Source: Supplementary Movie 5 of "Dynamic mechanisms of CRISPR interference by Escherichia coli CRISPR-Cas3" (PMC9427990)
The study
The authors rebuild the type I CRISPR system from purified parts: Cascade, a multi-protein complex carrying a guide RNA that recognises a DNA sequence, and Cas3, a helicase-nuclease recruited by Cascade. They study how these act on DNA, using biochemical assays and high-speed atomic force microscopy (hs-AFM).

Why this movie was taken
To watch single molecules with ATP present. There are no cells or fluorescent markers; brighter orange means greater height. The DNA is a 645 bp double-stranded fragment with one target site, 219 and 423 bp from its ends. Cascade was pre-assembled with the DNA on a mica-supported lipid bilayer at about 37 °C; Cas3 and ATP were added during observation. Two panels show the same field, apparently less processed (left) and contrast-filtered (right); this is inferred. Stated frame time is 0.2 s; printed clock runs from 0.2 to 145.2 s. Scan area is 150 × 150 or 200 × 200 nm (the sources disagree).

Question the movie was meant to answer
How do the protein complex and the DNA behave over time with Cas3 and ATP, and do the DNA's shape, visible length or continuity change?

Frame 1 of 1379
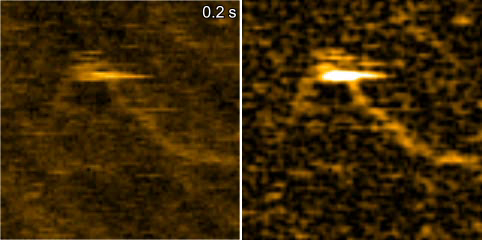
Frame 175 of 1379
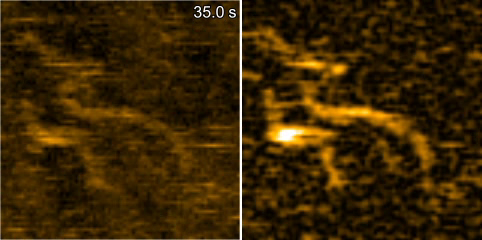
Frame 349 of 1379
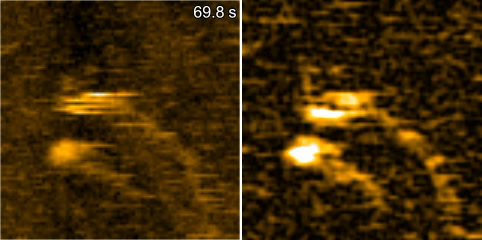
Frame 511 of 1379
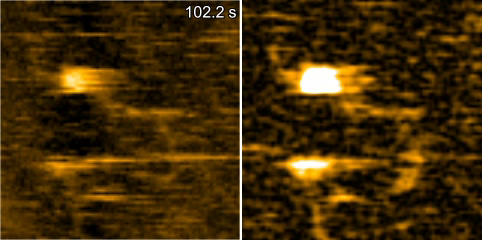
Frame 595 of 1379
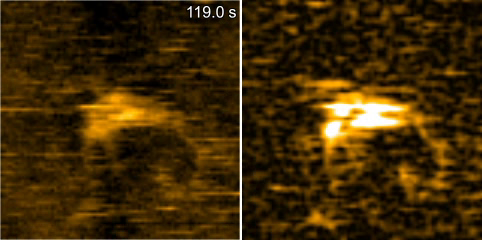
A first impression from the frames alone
Release looks about as slow as reeling, which is unexpected if a motor simply slips. Seen: in the first event the arm shortens over about 0.8 s and recovers over about 0.8-1.0 s. In the second it draws in over about 1.2 s and takes a second or more to lengthen from 67.0 s. Established: a helicase that loses its grip frees DNA abruptly, while a motor stepping back on itself or the other strand returns at motor-like speed. Inference: gradual recovery could mean reverse translocation or strand switching, slow re-spreading of slack DNA against membrane friction, or a lifted arm resettling. These have different implications for the slip explanation I favoured.

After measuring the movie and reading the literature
Seemingly slow DNA release partly cropped from view
In the one of two events that can be timed, the DNA arm pulled in by Cas3 regained its length in about two scans (0.4 s), and in the other the viewing window jumped and cut off the DNA end, so its apparently slow release cannot be timed.

Cas3, held at the target by Cascade, pulls in the long DNA arm and later lets it out. The first reader thought letting out was as slow as pulling in, which might mean a motor running backwards. The tests that could show that (changing ATP, faster scans, more events) cannot be run here, so the mechanism stays open. What can be tested is the timing, in two events on one molecule; one of the two can be timed.

Every 0.2 s scan appears in the slow-playback inserts. I used the left panel, since the right one blends about three scans.

First event. The raw arm is 104-112 nm until 26.8 s, 62 and 58 nm at 27.0 and 27.2 s, 88 nm at 27.4 s and about 125 nm at 27.6 s. Recovery takes about 0.4 s with one intermediate scan, so it is neither a single-scan snap nor the 0.8-1.0 s claimed. The recovery points do not depend on the trace threshold; the shortening points do. That fall and rise look comparable therefore rests on two or three scans each. The paper's own plot has the same shape.

Second event. As release begins, the whole field, including the neighbouring complex, moves right by roughly 75-80 of 240 pixels. From 67.2 to 68.2 s, 6 of 6 traced arms end at the right border. Full-length arms moved there and cut would read 61-91 nm (medians), close to most readings (58-107 nm). Short reeled arms moved there would reach the border in 0 of 44 cases from 67.6 s on, against 4 of 4 seen, so the arm had already lengthened by then. Evidence against a fully released arm: a half-released arm would also touch the border, short arms could touch it at 67.2 s, the 67.4 s reading is above the simulated range, and 4 of 11 full arms would have stayed in view at 68.0-68.2 s. The release time is therefore unknown, not slow. Figure 5b plots this interval as 'reel out' without greying it.

Mechanism. Plotted average rates (about 140 bp/s in, 230-320 bp/s out, my arithmetic) overlap the 89-316 bp/s quoted for Cas3, so motor-paced return is not excluded; nor are slip with spreading, or DNA lifting off and resettling. BLM helicase mostly rezips abruptly and occasionally slowly. None of three other movies opened shows a release.

Verdict: one quick release already plotted in the source, and one release hidden by cropping. The claim of slow release is not established.

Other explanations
1. Slip, then slack DNA spreading or re-adhering on the bilayer. FOR: recovery in two scans in event 1; lipid chosen for DNA mobility. AGAINST: two intermediate scans; no friction measurement. About 0.45.

2. Part of the change is DNA lifting off the surface and resettling. FOR: the steepest fall (104 to 62 nm in 0.2 s, about 600 bp/s at 0.34 nm/bp) exceeds reported Cas3 means of 89-316 bp/s. AGAINST: that pair is threshold-sensitive, and the paper's plotted reel averages about 140 bp/s (112 to 65 nm in 1.0 s), within motor range. About 0.25.

3. Reverse translocation or strand switching. FOR: the plotted recovery averages about 230-320 bp/s, overlapping motor speeds; BLM shows occasional slow rezipping; intermediates exist. AGAINST: Cas3 is reported to move 3'-to-5'; BLM rezipping is mostly abrupt (under 30 ms); no ATP series. About 0.1.

4. Event 2 is really slow, at about 1.5 s. FOR: the plotted trace is ragged and low to 68.0 s. AGAINST: edge contact makes those values lower bounds. About 0.2; separate from the mechanism odds.

5. Tracking error in event 1. AGAINST: threshold-independent at 27.2-27.6 s and agreeing with the plotted trace to 7-8 nm at 27.2 and 27.4 s, 17 nm at 27.6 s. About 0.1.

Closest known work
PMC9427990 (source, opened): same two events with a per-scan trace; no rate comparison found, and the event-2 interval is not marked as out of frame. What is left as new is only that caution and the 0.4 s estimate.

PMC4402530 (BLM helicase, opened at passages): gradual unwinding, mostly abrupt rezipping under 30 ms, occasionally slow. Same question of slip versus slow return; different enzyme, magnetic tweezers.

PMC7074321 (Cas3 review, opened at passages): Cas3 reeling and mean speeds of 89-316 bp/s, citing Redding 2015 and Loeff 2018, which were not found by search and not opened.

PMC3999857 (Pif1 periodic reeling, abstract only): repeated ssDNA reeling; different enzyme.

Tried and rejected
Real-time frames were rejected for rates (0.6 s apart) and the right panel for timing (blended). The tracer failed on 25.0, 26.4, 29.0, 61.0, 61.4, 63.8, 64.2 and 64.6 s (ran along a streak, stopped early or jumped to noise); 28.4 and 28.6 s also look wrong. None was used. Opposite-sector background traces gave 0-52 nm, which overlaps the reeled length, so short readings rest on the visible arm, not on the number alone. The idea that edge contact proves full release was dropped: a partly released arm would touch too, and at 67.2 s so would a reeled one. Searches on Cas3 returned no release-kinetics paper.

